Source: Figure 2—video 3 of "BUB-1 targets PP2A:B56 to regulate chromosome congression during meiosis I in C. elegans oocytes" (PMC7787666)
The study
The authors film fertilised oocytes dissected from C. elegans worms and ask what PP2A, a phosphatase built from scaffold, catalytic and regulatory subunits, does in female meiosis I and how it is directed to its sites. PPTR-1 and PPTR-2 are the two worm regulatory subunits of the B56 family.

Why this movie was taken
It is part of the basic description of where the B56 subunits are, in an oocyte with no depletion or mutation mentioned. PPTR-2 is tagged with GFP at its own gene; mCherry::histone marks the chromosomes. Three panels show the same oocyte: left, PPTR-2::GFP (grey); middle, mCherry::histone (grey); right, merge (GFP green, histone magenta). Spinning-disk confocal, maximum-intensity projections. The printed clock, in seconds relative to metaphase I (time 0), runs from -80 to 400 s. Scale bar 10 µm. The first frame also carries display-scaling, image-size and despeckle-filter notes.

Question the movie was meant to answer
Where is PPTR-2 in the oocyte during meiosis I, relative to the chromosomes, and does this change over time?

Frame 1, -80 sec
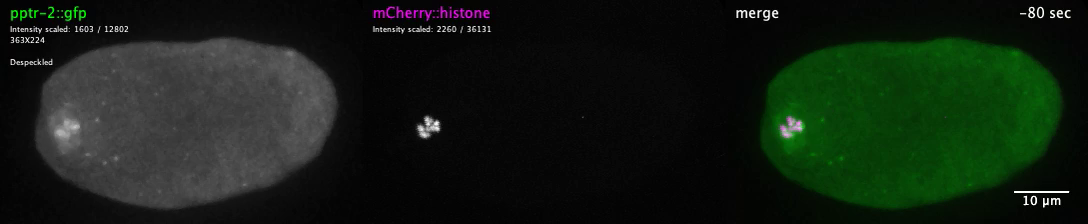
This fertilised C. elegans oocyte is preparing to divide its six bivalents, each a pair of homologous chromosomes held together by a crossover. It has no centrosomes, so microtubules gather around the chromosomes and sort into a bipolar spindle near the cortex. In anaphase I the homologues part, and one set leaves in a tiny polar body while the egg keeps nearly all its cytoplasm. Kinases such as Aurora B and BUB-1 drive these steps. Phosphatases such as PP2A oppose them, and its B56 subunit helps choose where the enzyme acts. PPTR-2::GFP is made from its own gene, so the movie can follow where this subunit goes as the chromosomes align and separate.

At 80 s before metaphase, the oocyte is in prometaphase: the histone-marked bivalents form a compact cluster of separate bodies near one end of the cell, not yet an orderly plate. PPTR-2 is already concentrated on them, with a weaker halo around them that probably marks the forming spindle, though tubulin is not labelled. Much PPTR-2 remains diffuse in the cytoplasm, and a few small puncta of unknown identity lie away from the chromosomes. In the projection, PPTR-2 cannot be assigned to kinetochores, the region between homologues, or chromatin itself.

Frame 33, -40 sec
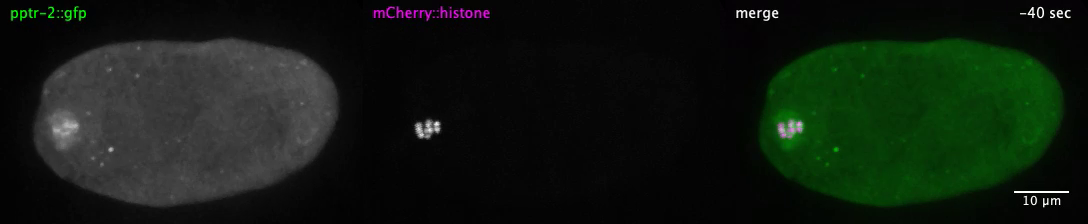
The oocyte is aligning its bivalents. Over these 40 s the irregular cluster becomes a compact, more regular array with histone-marked lobes in two rough rows, as expected if each bivalent is turning to point its homologues toward opposite poles. Microtubules and chromosome-bound motors probably drive this, but neither is labelled.

PPTR-2 stays on the chromosomes and reorganises with them, its broad patches becoming narrower, streak-like bands along the forming plate by -60 s. Some of this signal may lie between the two rows of lobes, which would fit the region between homologues, but the projection cannot separate that from kinetochores or chromatin. The weaker PPTR-2 halo persists on both sides of the plate, supporting association with the spindle area. The plate stands roughly perpendicular to the nearby cortex, so the spindle axis probably still lies parallel to it. The homologues have not begun to separate, and the cytoplasmic puncta shift and vary in brightness without visibly joining the chromosomes.

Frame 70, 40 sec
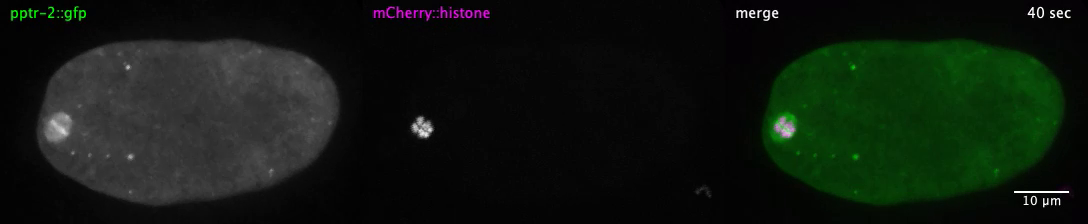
The oocyte reaches metaphase I and begins turning its spindle while the homologues are still paired. The plate, roughly perpendicular to the nearby cortex at -40 s, is slightly tilted by 0 s and clearly oblique by 40 s, so one end of the inferred spindle axis is swinging toward the cortex. The PPTR-2 halo also becomes shorter and rounder, consistent with spindle shortening. In worm oocytes, shortening and dynein-driven rotation normally precede polar-body formation; neither microtubules nor dynein is labelled here.

PPTR-2 resolves into a sharp line running between the two rows of histone lobes. This strengthens the earlier suggestion that much of it sits at the midbivalent, between homologues, where other work places Aurora B and BUB-1. BUB-1 is a plausible B56 docking protein, and PP2A there could counter Aurora B phosphorylation, but this movie tests neither. Weaker PPTR-2 signal still surrounds the lobes, so a kinetochore pool remains possible. The rows have not clearly parted.

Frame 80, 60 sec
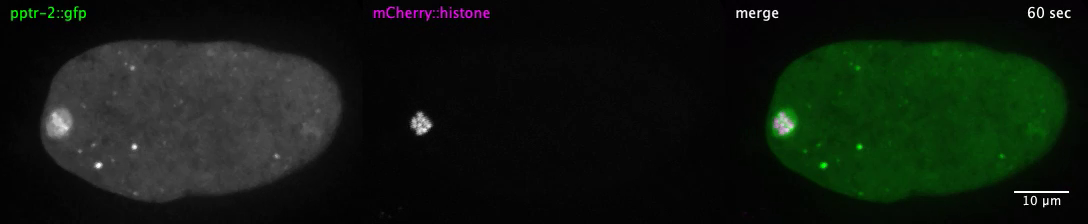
The oocyte is still preparing to part its homologues: the spindle area keeps shrinking, and the histone rows have not visibly separated. Over this single 20 s step the tidy rows of histone lobes become a tight, diamond-shaped group of smaller lobes. The spindle may be turning partly out of the image plane, so that the projection overlays bivalents that had been seen side-on; within the plane its tilt changes by only a few degrees.

PPTR-2 still forms a line through the middle of this group, at nearly the same tilt as at 40 s, but the line is thicker and less even. Much of PPTR-2 therefore probably stays at the midbivalent while bivalents overlap in the projection, although some spread onto chromatin is possible. The PPTR-2 halo becomes smaller and stays compact next to the cortex, consistent with continued spindle shortening, so there is no sign of PPTR-2 being lost from the spindle region. Two cytoplasmic puncta now stand out brightly at a distance from the spindle; their identity remains unknown, and they may simply have moved into the imaged depth.

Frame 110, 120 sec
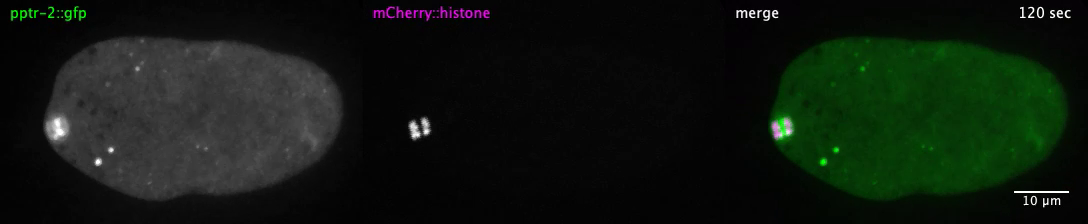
The oocyte finishes turning its spindle and enters anaphase I. The chromosomes stay in a tight group until 80 s. By 100 s they resolve into two sets, and by 120 s these are parallel rows about 2 µm apart, centre to centre. One row now faces the nearby cortex and will probably enter the polar body. Separase cleavage of the cohesin holding homologues together normally triggers this step, but the movie does not show it.

PPTR-2 keeps its line between the homologues through 80 s. The line then swings by roughly 20-25° with the plate and, as the sets part, thickens into a bright, lumpy band between them, where the central spindle is expected to form. In other worm oocytes the midbivalent rings, which hold Aurora B and BUB-1, stretch into rods between the separating chromosomes [PMC6679583]; the PPTR-2 band could follow the same structures. Weaker PPTR-2 signal still overlaps the chromosomes, while the surrounding halo has shrunk closely around them. From 60 to 120 s PPTR-2 also forms a branched patch a few micrometres long near the opposite end of the oocyte; its identity is unknown.

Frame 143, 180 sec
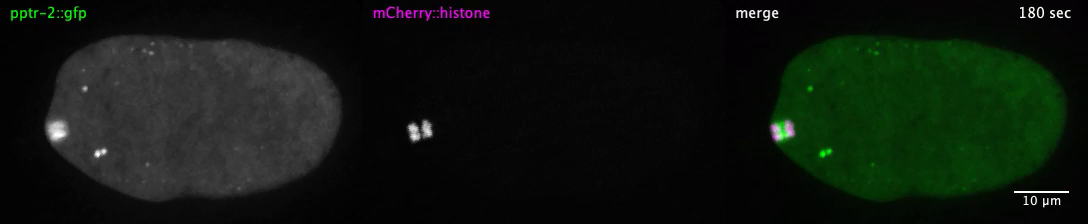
The oocyte is in early anaphase I, but its homologue sets move apart slowly: over 60 s their centre-to-centre distance grows only from about 2.1 to 2.3 µm, close to the measurement limit. Separation along the viewing axis would be missed in this projection. In other worm oocytes, the sets are about 2.5 µm apart when the second phase begins and central-spindle microtubules lengthen and push them apart [PMC5684144]; that phase has probably barely begun here. The outer set stays close to the cortex, and no polar body is visible yet.

PPTR-2 is still strongest between the sets, where its signal holds nearly steady through this minute. Its band broadens as the sets part, and its edges overlap the chromosomes, a little more on the outer set than at 120 s. It therefore still looks mainly like a pool between the homologues, probably on the central spindle; the overlap could be a chromosome-bound pool or blur from this bright band. Little halo remains beyond the chromosomes. The two bright cytoplasmic puncta move closer together without joining the spindle.

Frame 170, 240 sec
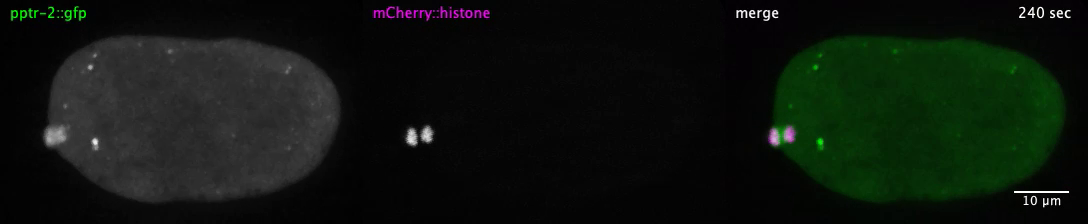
The oocyte pushes its homologue sets further apart in anaphase I and probably starts to extrude the outer one. Centre-to-centre distance grows from about 2.3 to nearly 3 µm by 220 s, then shows no clear further gain. Elongating central-spindle microtubules, unlabelled here, probably drive this. The outer set now sits at a small bulge in the cell outline, which fits early polar-body budding, but no constriction is visible.

PPTR-2 begins to leave the region between the sets by 200 s and keeps falling: by 240 s its signal there, above the cytoplasm, is only about half that at 180 s. It falls less on the chromosomes, so the central peak flattens by 220 s and PPTR-2 spans both sets and the gap almost evenly. PPTR-2 is probably released as the central spindle and its possible docking proteins are remodelled; in other worm oocytes BUB-1 also becomes diffuse and weaker late in anaphase [PMC6679583]. The cytoplasm dims by only about 15%, so bleaching or focus is unlikely to explain all of the loss. The paired cytoplasmic puncta draw together and stay bright, separate from the spindle.

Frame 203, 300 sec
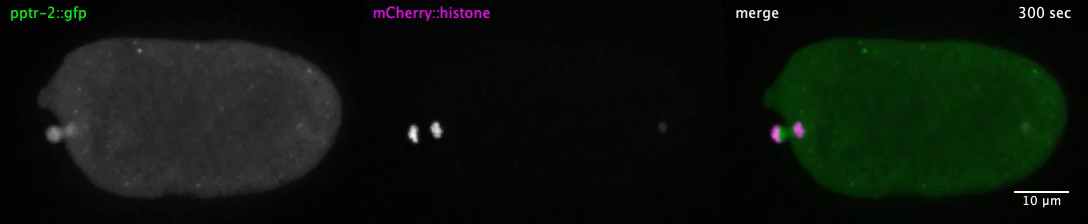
The oocyte now pushes its outer homologue set out into a forming polar body. Separation resumes after the brief plateau at 240 s, with centre-to-centre distance rising from about 2.8 to 4.2 µm, probably by central-spindle elongation. By 300 s the outer set sits in a rounded bud, joined to the oocyte by a narrowing neck; an actomyosin ring is the likely constrictor, but is unlabelled. A second, chromosome-free bulge grows beside it, perhaps a bleb from cortical contraction.

PPTR-2 continues to leave, and fades most from the region between the sets: the signal above cytoplasm falls by about two thirds there, against roughly 40-50% on each set. What remains forms two patches, strongest toward the faces the sets turn to each other, with a weaker trace along the neck. The patches are about equally bright over the two sets by 300 s, so both keep some PPTR-2, although trapped cytoplasm may add to the bud signal. The paired puncta dim and disappear by 300 s, through dispersal or movement out of depth.

From 260 s, a faint histone-marked body appears at the opposite end, probably sperm chromatin entering the imaged depth; weak PPTR-2 signal overlaps it by 280-300 s.

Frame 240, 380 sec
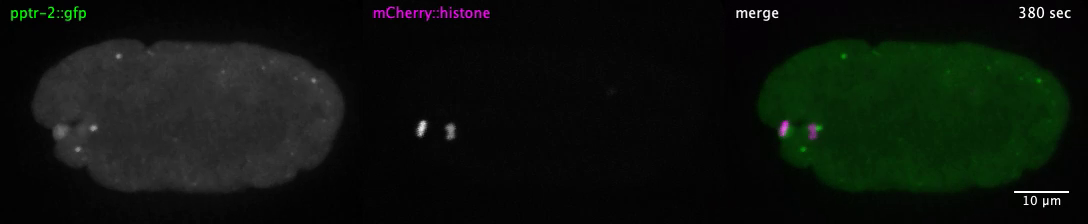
The oocyte is close to pinching off its first polar body. Between 300 and 340 s the neck thins, and by 360-380 s no clear bridge remains, though a fine one, or one out of the imaged depth, could be missed. The homologue sets separate from about 4.2 to 5.3 µm, with more than half of the gain by 340 s. The oocyte surface also bulges up on both sides of the bud, leaving it in a notch, while shallow folds appear elsewhere, consistent with broad actomyosin contraction. The chromosome-free bulge broadens into one of these shoulders, so it was not a second polar body.

PPTR-2 drops to about cytoplasmic level in the neck by 340 s. It also weakens on the inner set but stays about 1.4 times as bright as the surrounding cytoplasm at 380 s. The inner histone signal dims over the same period, so part of this loss may come from that set leaving the best-imaged depth. The polar body loses a little PPTR-2 by 320 s and then holds steady, mainly on the oocyte-facing side of its chromosomes, perhaps a central-spindle remnant or trapped cytoplasm. Two puncta brighten in the cytoplasm from 320 s. One overlaps the edge of the inner set, but their identity is unknown.

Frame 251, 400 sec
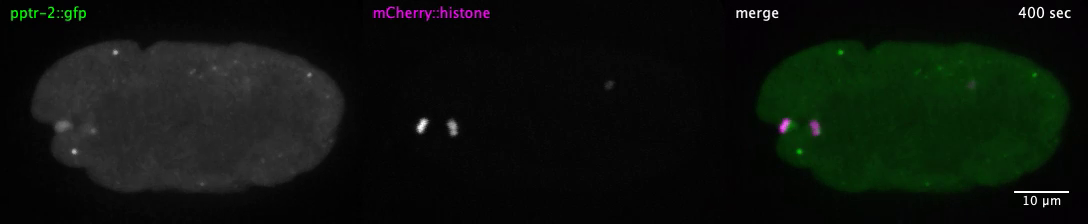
The oocyte has largely finished its first meiotic division: one homologue set sits in the polar body and the other stays inside the egg. Their separation still grows by about 0.3 µm in this last 20 s, to 5.6 µm. With no clear bridge visible, this could be the last spindle elongation or simply the two bodies drifting apart. The polar body still lies in its notch, and the surface folds persist, so the cortex has not yet relaxed.

The retained chromosomes become brighter in histone, supporting the idea that they had earlier dimmed by leaving the best-imaged depth. PPTR-2 does not rise with them: it stays weak but still above the cytoplasm, and the bright punctum at their edge is reduced to a faint spot. PPTR-2 beside the polar-body chromosomes holds steady. The probable sperm chromatin is clearer again, without obvious PPTR-2 enrichment.

Overall, PPTR-2 moved from prometaphase chromosomes to a line between homologues, then to a band between the parting sets, before most of it dispersed and weak pools stayed with both sets. That path fits a locally targeted phosphatase subunit, but does not test its function.

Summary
The oocyte aligns six bivalents on a spindle built without centrosomes, brings the spindle end-on to the cortex, and discards one homologue set in a polar body. PPTR-2 probably brings PP2A to chromosomes and spindle, where it can oppose kinases such as Aurora B.

From -80 to -40 s the clustered bivalents formed a plate carrying PPTR-2, within a weaker halo. From 0 to 40 s PPTR-2 sharpened into a line between the paired homologues while the spindle turned, and the line persisted to 80 s. The homologues visibly parted by 100-120 s, leaving PPTR-2 as a bright band between them through 180 s. The band faded from about 200 s, losing roughly half its signal by 240 s, and PPTR-2 then spanned both sets and the gap more evenly. The outer set occupied a necked bud by 300 s, and no clear bridge remained by 360-380 s. The sets were about 5.6 µm apart at 400 s, each keeping only weak PPTR-2. Tubulin, cohesin and actomyosin were unlabelled, so their roles come from other work.

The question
This movie answers the question partly: PPTR-2's broad location and its change over time are clear, but its exact chromosomal sites are not. PPTR-2 concentrates on prometaphase chromosomes (-80 s), forms a line between homologue rows at metaphase, with weaker signal around it (0-40 s), then lies mainly between the separating sets (100-180 s), overlapping both. The region between the sets loses it first; weak signal remains on the retained set and in the polar body at 380-400 s. A diffuse cytoplasmic pool is present throughout. The line fits the midbivalent, but the projection and lack of kinetochore, Aurora B or tubulin markers leave kinetochore, chromatin and spindle pools unresolved.

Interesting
1. PPTR-2 clears from between the homologue sets faster than from the sets themselves (180-340 s), and weak pools stay with both. The order is clear; whether the remainder is docked or trapped is not. The polar body ends somewhat brighter than the retained set here, but the retained set also dims in histone, and in the wild-type oocyte of Figure 3—video 2 the retained set keeps at least as much, so that asymmetry is probably not general. Photobleach each pool, and follow the retained set into meiosis II.

2. PPTR-2 puncta appear, pair and vanish away from the spindle. They could be protein-RNA condensates, vesicles or autofluorescent granules; I am confident they exist but not what they are. Image an untagged oocyte, then co-label P granules and endosomes.

3. The probable sperm chromatin lies about 12 µm further into the egg at 400 s than at 300 s, roughly 0.1 µm/s on average. Cytoplasmic streaming, which needs kinesin-1 in other worm zygotes [PMC11288632], could carry it. It is not visible from 320 to 360 s, so the displacement holds only if this is the same body; the mechanism is a guess. A branched PPTR-2 patch lay close to where this body later appears, at 60-120 s, and may or may not be related. Track it in full volumes with labelled sperm mitochondria and yolk, with and without kinesin-1.

